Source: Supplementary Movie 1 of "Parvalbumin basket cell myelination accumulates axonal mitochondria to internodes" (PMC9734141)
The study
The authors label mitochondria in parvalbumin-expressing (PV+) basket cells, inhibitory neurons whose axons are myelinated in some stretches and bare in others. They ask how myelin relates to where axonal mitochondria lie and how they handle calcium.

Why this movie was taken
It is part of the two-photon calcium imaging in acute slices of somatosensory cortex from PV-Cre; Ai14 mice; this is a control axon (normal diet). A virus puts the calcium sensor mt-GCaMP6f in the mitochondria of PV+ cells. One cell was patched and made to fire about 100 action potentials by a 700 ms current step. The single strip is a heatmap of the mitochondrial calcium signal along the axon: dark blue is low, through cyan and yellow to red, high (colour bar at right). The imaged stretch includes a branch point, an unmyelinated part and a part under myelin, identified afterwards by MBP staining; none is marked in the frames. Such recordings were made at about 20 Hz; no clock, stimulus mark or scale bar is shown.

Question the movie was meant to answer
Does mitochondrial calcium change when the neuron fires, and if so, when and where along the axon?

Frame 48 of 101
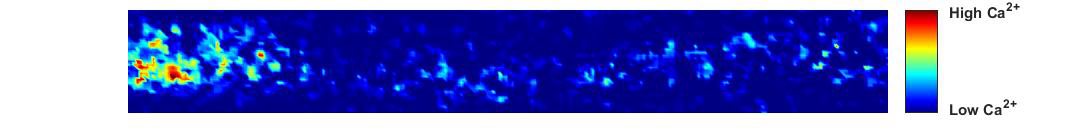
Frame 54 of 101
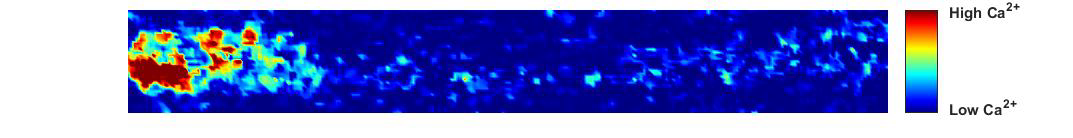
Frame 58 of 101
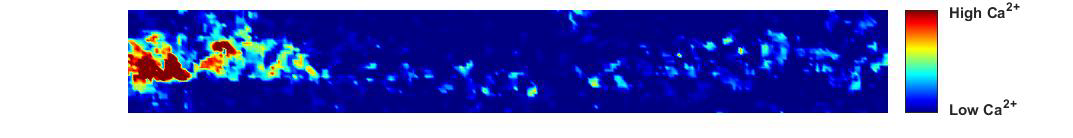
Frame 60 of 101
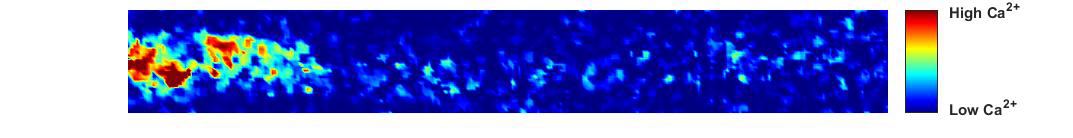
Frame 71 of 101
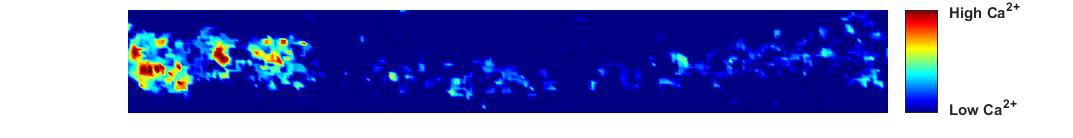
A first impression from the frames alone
Mitochondria of one axon divide into strongly loading and apparently silent groups, with a boundary that never moves. Seen: mt-GCaMP6f signal climbs to the top of the scale in the first quarter. The zone's outer limit is already in place by frames 48-49 and is essentially unchanged at frames 55, 63, 75 and 98. The midway and far groups, visible at rest before firing, stay within their flicker. Established: spikes should cross the stretch within milliseconds, and separate matrices do not share calcium. Inference: calcium entry or uniporter competence changes over a short distance, instead of calcium spreading from a source. The authors' legend (response at the branch point, none under myelin) fits, but a stretch with little resting sensor hides the exact boundary.

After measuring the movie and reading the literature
Mitochondria beside myelin load calcium; those beneath hardly
In the one axon filmed, about 100 spikes made mitochondria at the bare branch point load calcium strongly while those a few micrometres away under myelin hardly responded, and once filled the loaded zone kept its edge; the authors already plot and explain this.

What this single recording cannot show is the cause: calcium in the cytosol was not imaged with the mitochondria, and no test proved that the quiet mitochondria could have responded.

What is seen, in one axon and one train, is a clean split. Of 28 labelled stretches, all 7 left of the border brighten 5.7-10.9-fold and all 21 to the right stay between 0.87 and 2.04-fold. The measure therefore detects a response where there is one. The quiet mitochondria are about as bright at rest as the loaded ones.

The border does not move once the zone has filled: its half-maximum is at columns 182-187 from frame 53 to the end. The first reader placed this at frames 48-49, which is too early; the half-maximum travels from column 153 to 185 over frames 47-55. The resting sensor also ends near there, at column 174, so the sharpness partly reflects where one mitochondrial group stops. The authors measured such a gap: mitochondria mostly avoid the first 2 um of the sheath. The quiet groups creep up slightly, but background does too, and about half of the remainder already appears before the train.

The authors' myelin staining of this axon puts the responding mitochondria at the branch point and the flat ones along the sheath. In a second axon, cytosolic calcium rises at both ends of a myelinated internode and by only about 2% as much in its middle. Across cells, myelinated mitochondria respond less, and more so after demyelination. Limited entry under myelin is thus the likely reason.

Some results pull the other way. Pooled control and demyelinated responses do not differ, branch-point responses fall when myelin is lost, some myelinated mitochondria respond, and the internode near the branch point in Movie 2 does show a weak signal. In Movie 2 one of two left-edge measures moves. The first reader's inference that calcium does not spread from a source is therefore not established; nodal entry with short-range spread fits as well. A uniporter difference is also open: in layer 5 axons, nodal cytosolic rises often lack a mitochondrial partner.

The result and its explanation are in the source paper's Figures 7-9, and the nearest later paper finds weak internodal signals in both compartments of layer 5 axons. What remains is a number for the edge and a filling order too weak to claim. The finding is real but already published.

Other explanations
1. Weak sensor or low uptake competence in the quiet mitochondria (about 12% as main cause). For: no positive control here; in layer 5 nodes cytosolic rises are only irregularly paired with mitochondrial ones, so uptake can fail despite calcium entry. Against: cytosolic calcium is itself low under myelin in another axon, and some MBP+ mitochondria respond.

2. Spike failure beyond the zone (about 3%). Not tested here. Against: in Movie 2 calcium rises on both sides of a quiet internode, one other axon.

3. Short-range spread from the branch point into the loaded zone (about 30% as a contributor; compatible with the main reading). For: outward order of filling, frames 43 to 48, and half-maximum moving from 153 to 185 over frames 47-55; late weak signal in the near internode of Movie 2. Against: amplitude-matched half-rise times overlap in one class (48.2, 48.6, 48.6) and differ in another (47.3 against 50.3), with wide intervals; zero-clipping delays dim pixels.

4. Display or focus artefact as cause of the main contrast (about 2%). Against: resting signal is similar in loaded and quiet groups, and the mid-far row centroid is steady (56.1, 55.2, 55.8). Against that: the column centroid falls from 261 to 229 between frames 1-20 and 80-101, mostly before the train (261 to 239); since the row position also moves 3 pixels between frames 1-20 and 21-40, a small early shift is possible, but it precedes the response.

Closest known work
PMC9734141 (source, opened): the same recording, contrast and explanation. Left over: a number for the steadiness of the edge and the order of filling.

PMC13039255 (opened in part), nearest other paper: mt-GCaMP6f with Cal-590 together in layer 5 pyramidal axons. Same: both signals very weak to non-existent in myelinated internodes (83 internodal mitochondria). Differs: pyramidal cells; strongest at the AIS; nodal mitochondria respond irregularly and do not differ from internodal ones (P>0.9999), unlike the PV+ branch point. Mitochondrial half-rise follows cytosol by about 150 ms.

PMC12440785 (opened in part): spike-evoked Ca2+ largely restricted to nodes of layer 5 axons, but often broader than Na+; internodal channels disputed. Cytosol only.

PMC7380941 (not opened, abstract): calcium entry in the layer 5 AIS; a possible route only.

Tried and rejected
Spreading wave from fill order: ordered threshold crossing, amplitude matching inconclusive; not claimed.

Internodal late rise: above the pre-train block null, but background rises too, and the background-matched test gives 0.005 within pre-train frames against 0.012 after; not claimed.

Withdrawn: Movie 2 left edge at columns 152-159 used a reference level close to zero; replaced by 139-148, with a second measure that moves.

Focus drift: no post-train row shift; early shift possible. Duplicate frames: none.

